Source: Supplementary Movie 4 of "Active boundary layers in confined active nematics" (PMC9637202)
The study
The authors assemble a cell-free, two-dimensional active nematic at a water/oil interface from bundled microtubules (bovine brain tubulin), clusters of Drosophila kinesin-1 motors and ATP. They confine it laterally with 3D-printed polymer walls, along which the filaments tend to lie parallel, and study filament order and flow close to the walls. Defects are points where filament alignment is undefined; in the bulk, +1/2 defects look comet-like and -1/2 defects trefoil-like.

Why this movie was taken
To view the filaments beside a flat wall at higher resolution, by confocal fluorescence. The grey signal is microtubules (3% of tubulin labelled with Alexa 647); dark areas have few or no filaments. Three panels, (a), (b) and (c), show different events. The wall is not labelled; it is probably the horizontal edge near the top. Scale bar 50 µm, printed in (a). A clock in seconds is printed in (c), 0.0 to 40.0 s; whether it applies to (a) and (b) is not stated.

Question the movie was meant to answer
How do filament arrangement and any defects next to a flat wall change over time in each panel?

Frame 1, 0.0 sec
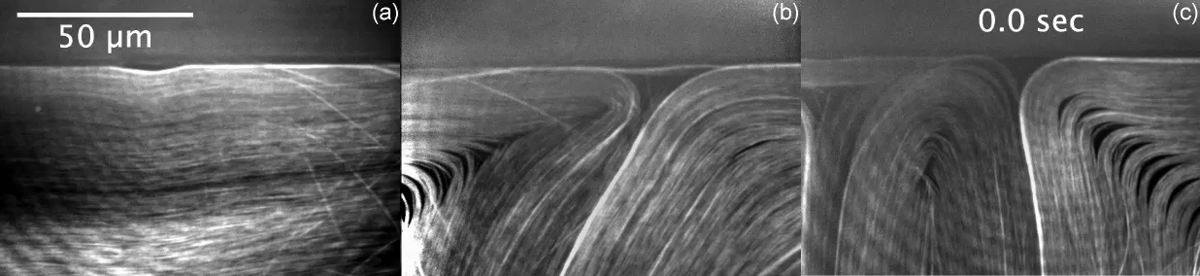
This is a cell-free active material built from bundled microtubules and clusters of kinesin-1. Each cluster can bridge neighbouring filaments and, burning ATP, walk toward their plus ends. Where the filaments are antiparallel they slide apart, so the bundles lengthen. From other work, such sliding makes aligned layers bend (PMC10165807), bends can create pairs of +1/2 and -1/2 defects, and theory gives +1/2 but not -1/2 defects self-propulsion (PMC9929493). The experiment asks how a wall that favours parallel alignment alters this cycle.

The three panels start in different states. In (a) the microtubules are well aligned, almost parallel to the wall, with only a shallow inward dip in the boundary layer, possibly an early bend. In (b) a filament-poor wedge at the wall forms a -1/2 defect, and beside it the left sheet makes a hairpin: its filaments run along the wall, turn at a rounded cap and return into the bulk. That hairpin is a +1/2 defect whose head faces the wedge, with its core only about 10 µm away. In (c) nested arches surround a comet-like +1/2 core with its head toward the wall, and filament-poor gaps lie on both sides, so two -1/2-like wedges flank it. Dark crescents in bent regions of (b) and (c) suggest that strong bending pulls bundles apart. Motion cannot yet be judged.

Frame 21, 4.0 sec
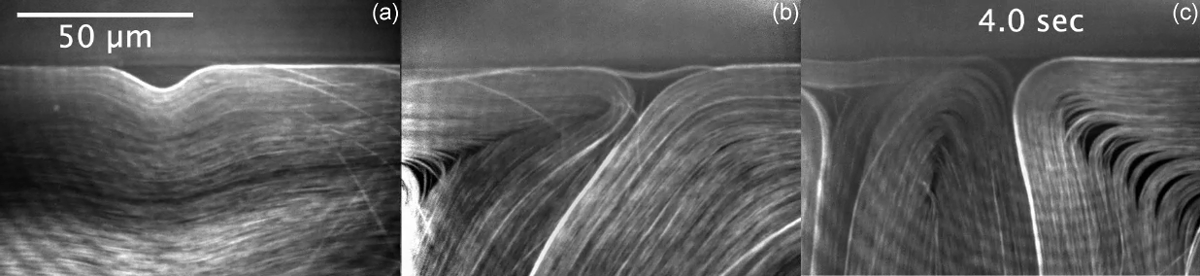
In (a) the aligned layer is buckling away from the wall. The shallow dip has deepened steadily into a V about 6–7 µm deep, leaving a filament-poor pocket against the wall, and the layers beneath it now bend as well. This supports the earlier reading of an early bend. Kinesin-driven extension probably puts the layer under end-on compression, and since the wall blocks outward bending, it folds inward. Inward flow from the bulk could contribute. No defect core is visible yet.

In (b) the right-hand sheet sweeps toward the +1/2 hairpin, narrowing the wedge until the two almost touch below it, so the -1/2 defect is pressed between the hairpin's cap and the wall. A thin bundle now sags across the top of the wedge. The dark crescents behind the hairpin shrink and shift sideways, so these gaps can close or be carried away within seconds.

In (c) the central +1/2 core barely advances, perhaps because the wall obstructs it. Another bright-edged sheet moves in on its left and narrows that wedge, which now has a clear three-sided, -1/2 shape, while the right-hand sheet's crescents shift and partly widen.

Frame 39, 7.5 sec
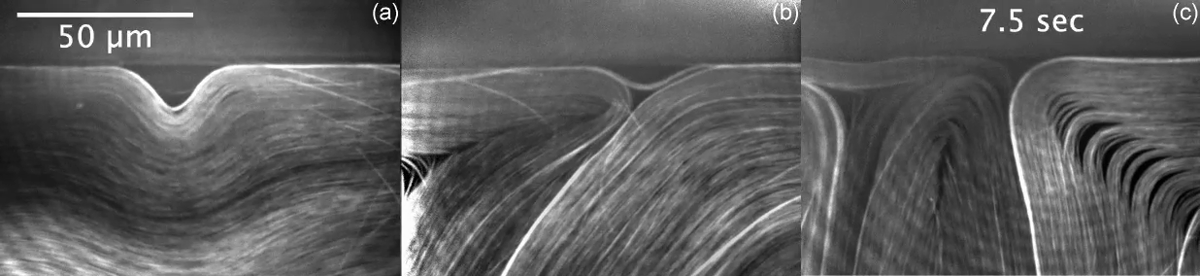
In (a) the boundary layer's buckle is still growing rather than relaxing. Its tip advances steadily to about 12 µm from the wall, while its mouth widens little, so the bend sharpens. Microtubules appear to crowd beneath the tip, where the signal brightens, and layers tens of micrometres deeper bow with it, so the whole aligned stack is deforming. A bright fleck in the layer to the left moves along the wall toward the fold at about 2 µm/s, nearly twice as fast as the fold drifts, so material on that side is feeding into the bend. This fits a bend instability fed by kinesin-driven extension. The layer still runs unbroken around the bend, so no defect charge has separated yet.

In (b) the right-hand sheet presses further against the +1/2 hairpin, so its core and the wall's -1/2 wedge are now separated mainly by the hairpin's own cap. The bundle across the wedge sags, opening a second small pocket against the wall.

In (c) the central +1/2 core remains nearly stationary between its two -1/2 wedges, but a dark cleft develops behind its head. The left-hand sheet closes in, and the right-hand crescents widen and lengthen, supporting the idea that bending opens gaps between bundles.

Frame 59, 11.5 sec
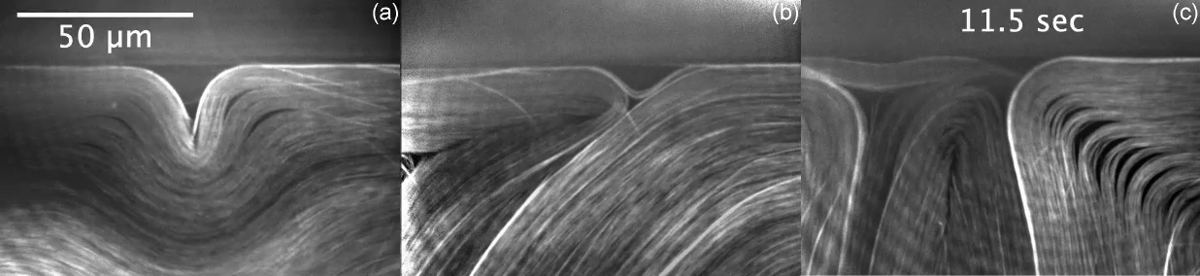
In (a) the buckle becomes a sharp fold and a defect pair begins to form. At about 8 s the bright edge bundle starts to peel from the layers beneath it at the tip, opening a dark pocket; the edge bundle then draws into a cusp by about 9 s and plunges to about 23 µm, drifting sideways. By 11.5 s the two edge bundles meet at an acute angle, so the wedge at the wall now has the orientation change of a -1/2 defect. Deeper microtubules still wrap around the pocket beneath the cusp, which makes it an early +1/2 core with its head toward the bulk, only micrometres from its partner. Crescent gaps on the shoulders again point to bending pulling bundles apart.

In (b) the right-hand sheet keeps sweeping across the +1/2 hairpin, squeezing the gap beside its cap, while the sagging bundle makes the small pocket under the wall deeper and narrower.

In (c) the left-hand sheet bulges toward the nearly stationary central +1/2, so the left -1/2 wedge is pushed toward it, and the right-hand crescents keep shifting.

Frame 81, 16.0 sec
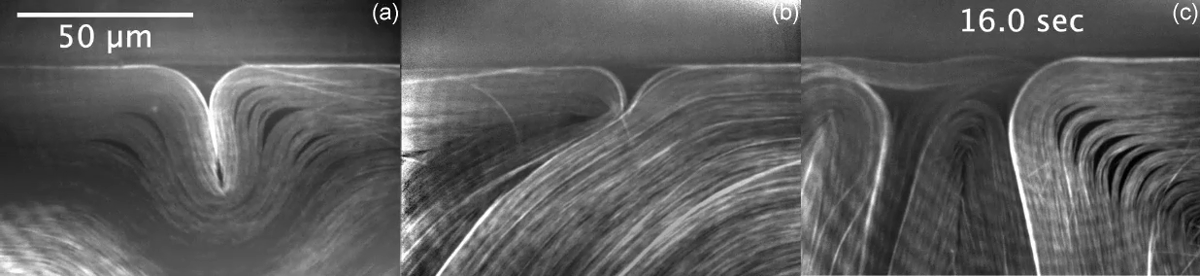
In (a) the buckle is zipping shut and the defect pair separates. The flanks come together first partway down, at about 13 s, and the bright edge bundles merge into a dense seam that lengthens as the tip advances from about 23 to 35 µm deep. The pocket that opened beneath the peeling edge bundle is carried along as a filament-poor void just behind the tip. Microtubules wrapping this void form a clear +1/2 core, moving inward at nearly 3 µm/s, while the open wedge stays at the wall as its -1/2 partner. Antiparallel sliding probably extends the flanks and drives the tip. Widening shoulder crescents indicate continuing bend strain.

In (b) the sagging bundle is drawn into the junction and the gap beneath closes, leaving one small -1/2 wedge at the wall. Only the hairpin's thinning cap now lies between it and the +1/2 core.

In (c) the left-hand sheet proves to be another +1/2 defect, with arches around a core that comes into view and moves along the wall. It narrows the channel beside the central +1/2, whose arched head draws about 4 µm back from the wall, while the right-hand gaps spread.

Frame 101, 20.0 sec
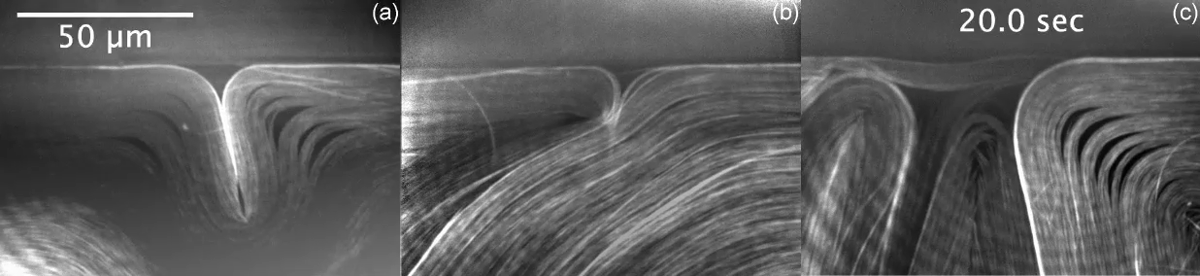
In (a) the new +1/2 core keeps driving into the bulk, so the pair separates while the wedge, its -1/2 partner, stays at the wall. The tip descends from about 35 to 44 µm and veers sideways, keeping a similar path speed of nearly 3 µm/s. The fleck beside the fold now turns inward too, at about 2.6 µm/s, so much of the tip's advance may be shared with the surrounding flow. The flanks close nearer the wall, shrinking the wedge and lengthening the dense seam, and the void moves with the tip.

In (b) the +1/2 and the wall's -1/2 are still distinct but very close. The hairpin's cap has thinned to little more than its edge bundle, which curls down from the wall into a tuft of fine bundles at the junction. The tuft perhaps bridges the sheets as one shears past the other.

In (c) the left +1/2 moves along the wall at roughly 2 µm/s. The central +1/2 is squeezed between its neighbours and pushed sideways, its head receding a further 4 µm or so from the wall, and its arches split. The two -1/2 wedges beside it approach each other beneath the wall layer.

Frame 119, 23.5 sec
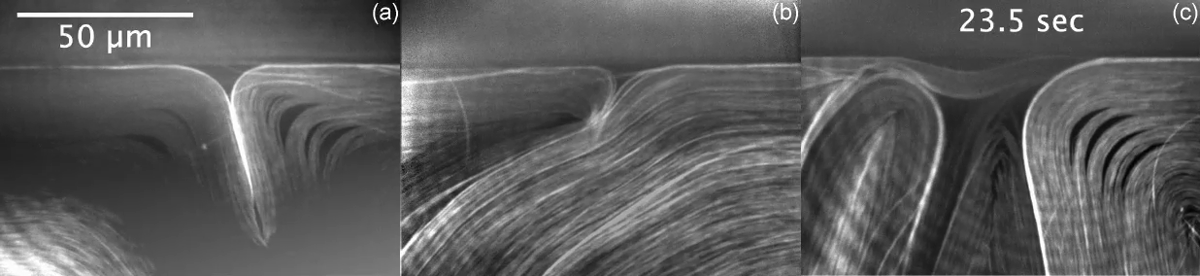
In (c) the central +1/2 is coming apart and the two -1/2 wedges that flanked it are joining. Between about 22 and 23.5 s its rounded cap frays into a chevron, with bundle ends no longer joined over the top, and the gaps on its two sides meet in one filament-poor space beneath the wall layer. The orientation around that space corresponds to about -1, the sum of two -1/2 defects. The left +1/2 still travels along the wall at 2–2.5 µm/s, so crowding probably drives this. The wall layer sags over the space but remains continuous.

In (a) the +1/2 core keeps driving into the bulk at about 2.6 µm/s, still veering sideways: the tip is about 51 µm deep while its -1/2 partner stays at the wall. The tip narrows to a point, and fewer filaments may now cap it.

In (b) the cap between the +1/2 core and the -1/2 wedge is reduced to a faint bundle. The tuft slides about 5 µm deeper along the junction, which fits bundles being dragged by shear between the sheets. The wedge is now very narrow but still has -1/2 character.

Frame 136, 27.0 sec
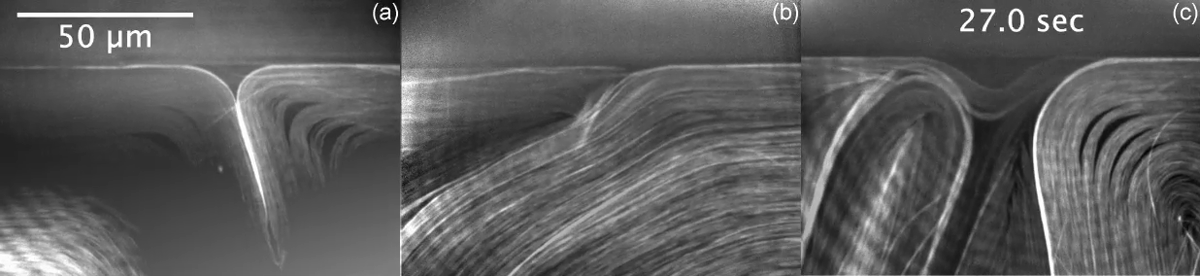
In (b) the wall's -1/2 defect and the neighbouring +1/2 annihilate. The last cap bundle of the hairpin fades and parts from the wall at about 25 s, and its wall-side end straightens along the wall. From then on the filament direction changes smoothly from the wall layer into the slanting sheet, with no wedge and no core. The tuft, left as a kink in the sheet's edge, marks where they met. The pair met when the thin cap between them failed; the core did not visibly plough into the wedge.

In (c) the central +1/2 core can no longer be traced: its broken flanks lie as a thin strip along the right-hand sheet. The space beneath the wall layer now has -1/2 rather than -1 character, as expected if one +1/2 was absorbed by two -1/2 defects. The left +1/2 travels about 8 µm along the wall, and ahead of it the wall layer sags from about 11 to 17 µm without breaking. The right-hand sheet curls around another +1/2-like core.

In (a) the +1/2 end narrows and slows to roughly 2 µm/s, near 57 µm deep. The fleck beside it moves inward as fast, so flow may now carry the tip.

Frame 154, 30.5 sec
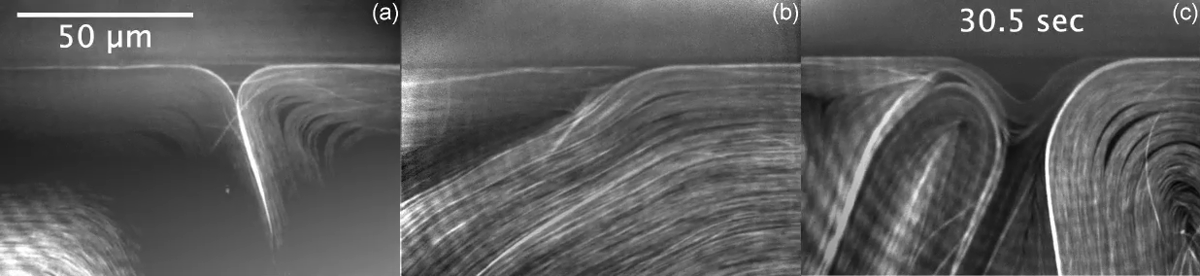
In (a) the +1/2 tip leaves the field. It keeps moving inward as a thin hook of bent filaments and reaches the deep edge of the view, about 60 µm from the wall, at about 28–28.5 s. The filaments that trailed behind it fade, so the visible end of the seam then lies at about 51 µm. What happens to the core beyond the view cannot be seen, whereas the -1/2 wedge stays at the wall.

In (b) the kink left by the annihilation smooths: the tuft flattens into the sheet, leaving a continuous slope from the wall into the bulk beside a dim, filament-poor region. Filament direction varies smoothly across it, so no new defect has formed.

In (c) the left +1/2 moves about 10 µm along the wall, at nearly 3 µm/s. It pushes the sagging wall layer down to about 21 µm, and the gap to the right-hand sheet narrows by about a third. The pocket above the sag carries no charge while the layer is continuous, but bundles at its lowest point begin to fray. Behind the moving head a dark, three-sided void comes into view from about 29 s, a -1/2-like arrangement near the wall. The right-hand crescents narrow, perhaps closed by compression.

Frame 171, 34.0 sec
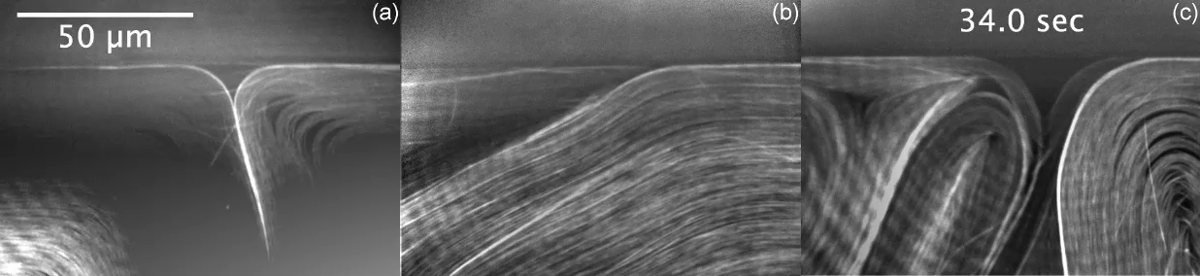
In (c) the wall layer tears and the remaining -1/2 defect opens onto the wall. Between about 31 and 34 s the bundles crossing the bottom of the sag fray and break, and the freed flanks turn down on either side, one along the left +1/2 defect and the other along the right-hand sheet. The filament-poor space below is squeezed shut, leaving a narrow cleft at the wall about 25 µm deep that now has -1/2 character. So the two -1/2 wedges and the central +1/2 have been replaced by one wall-bound -1/2. The left +1/2 travels about 9 µm along the wall at 2.5 µm/s, dipping slightly inward, and a dark gap widens over its head. The three-sided void behind it is carried in the same direction, between its flank and the arches of a following sheet, in keeping with a -1/2 defect.

In (b) the kink straightens into an even slope, while the sheet's edge rises by only about 1 µm. Contact with the wall does not spread, so the layers are smoothing rather than lining up along it.

In (a) the sharpened seam extends to about 54 µm without a visible +1/2 cap, and the wall wedge persists.

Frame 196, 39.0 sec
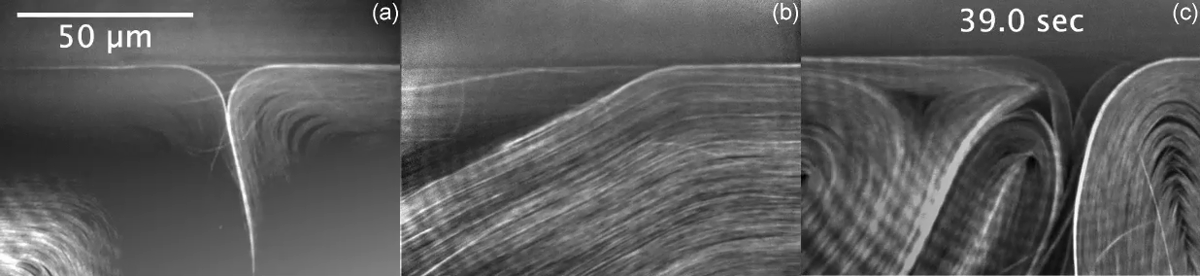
In (c) the recombined -1/2 defect settles as a cleft at the wall. Torn bundles join into continuous strands running from the cleft into the seam below, and the cleft persists although the right-hand sheet gives way by about 5 µm. The travelling +1/2 defect moves about 11 µm along the wall but veers inward by 6–7 µm, keeping a path speed of roughly 2.5 µm/s, and pulls away from the layers above it. The bundles on its trailing flank stay joined to the wall layer in a sharp fold, and the dark gap over the head grows. The trefoil void stays near the wall as the defect moves on, supporting the -1/2 reading. Arches around another +1/2-like core advance behind it, making the void's trailing side.

In (b) the deeper bundles of the sheet swing about 6 µm toward the wall, but its edge and contact point hardly move, so the realignment is partial.

In (a) the thin seam extends at about 1 µm/s to the field's edge, without a visible bent cap. The fleck nearby drifts inward at a similar speed, so bulk flow could be stretching the seam, though sliding within it is not excluded; the wall wedge remains.

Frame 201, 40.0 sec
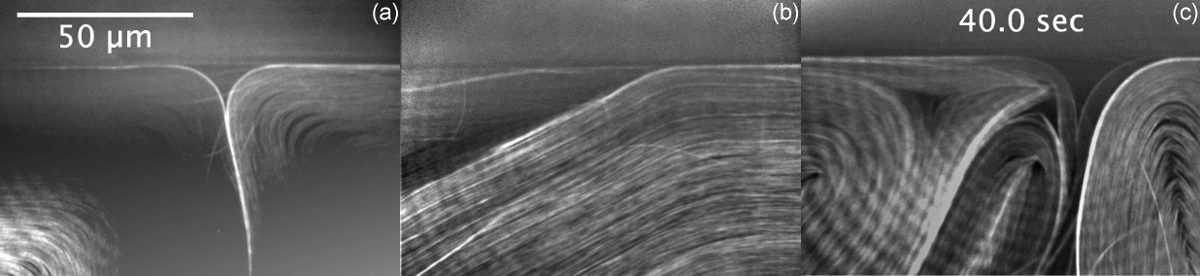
In this last second, the travelling +1/2 defect in (c) is still moving, with no sign of merging with the wall layer or the neighbouring sheet. Its core advances roughly 1.5 µm along the wall and about as far inward. The pointed fold above moves about as far or a little farther, while the right-hand sheet yields by about 1 µm, and the cleft stays open with its -1/2 character. The trefoil void and the next +1/2-like core shift the same way, so this second -1/2 is carried between moving defects.

In (b) the slanting sheet hardly changes, and no defect remains where the pair annihilated. In (a) the seam and wedge barely change.

Overall, the movie shows three fates of -1/2 defects at a wall. In (a) a buckle creates one by releasing a +1/2 into the bulk, in (b) one annihilates with a neighbouring +1/2, and in (c) two recombine into one after the +1/2 between them breaks up. Kinesin-driven extension probably powers all three, but sliding itself was not resolved.

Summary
Kinesin-1 clusters burn ATP to slide antiparallel microtubules, so bundles extend and buckle. Here a wall that favours parallel alignment blocks them on one side, and the panels show a wall-bound -1/2 defect being made, lost and merged.

In (a), an aligned boundary layer bent inward from 0 s. Its edge bundle peeled from the layers beneath at about 8 s, became a cusp by about 9 s and folded shut from about 13 s. A +1/2 tip moved inward at nearly 3, later 2 µm/s, and left the view about 60 µm deep at about 28.5 s. A -1/2 wedge stayed at the wall with a dense seam beneath it.

In (b), a wall -1/2 wedge lay beside a hairpin-shaped +1/2 defect. The hairpin's cap thinned, a tuft gathered there by about 20 s, and the last cap bundle gave way at about 25 s. The pair annihilated, leaving a smooth slanting sheet.

In (c), a central +1/2 sat between two -1/2 wedges. Another +1/2 travelling along the wall at 2–3 µm/s squeezed it. Its cap broke at about 23 s, the wedges joined, and the wall layer tore at 31–34 s, leaving one -1/2 cleft at the wall. A further trefoil void came into view behind the traveller from about 29 s.

Sliding itself was not resolved, and times for (a) and (b) assume the clock applies.

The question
The movie answers it for one event per panel. Filament orientation along paths around each site supports the charges. In (a) the wall site changes from 0 (7.5 s) to -1/2 (11.5 s) as a +1/2 separates, and the wedge persists to 40 s. In (b) the wall site is -1/2 up to 23.5 s and 0 from about 25 s, when the adjacent +1/2 also disappears. In (c) two -1/2 wedges and a +1/2 (4–20 s) become one -1/2, first beneath the wall layer (27 s) and then at the wall (34–40 s). The intermediate -1 state at 23.5 s is less certain, because the filaments there are sparse. Each event appears once, so frequency and cause remain open.

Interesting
1. The wedge in (a) stays at the wall while its partner leaves, and the two in (c) end as one wall cleft, so the wall may retain negative defects until a +1/2 meets them, as in (b). In the companion movie of a circular pool, one wall defect with a similar bright seam persists across its whole recording. I am confident of the persistence, but not of the cause. Tracking many defects at walls and in the bulk would test it.

2. Topology changes here only when bundles peel or break: the edge bundle peels at about 8 s in (a), the cap parts at about 25 s in (b), and the cap and then the wall layer break in (c). Crescent gaps also open where bundles bend strongly, and those in (c) narrow between about 12 and 30 s. Bending may separate bundles faster than depletion and motor crosslinks hold them. I am moderately sure; loss of focus could contribute. Varying depletant or kinesin concentration while imaging z-stacks would test it.

3. As the fold in (a) closes, its flanks form a dense seam that keeps lengthening after the tip leaves, while the surrounding bulk loses its filament texture and becomes a smooth haze. A fleck beside the fold moves inward at speeds close to those of the tip (2.3 µm/s) and later the seam (1.2 µm/s), so flow may carry both. Antiparallel sliding within the seam remains possible. Photobleached stripes or polarity-marked microtubules would reveal sliding, and z-stacks would show whether filaments left the focal plane.

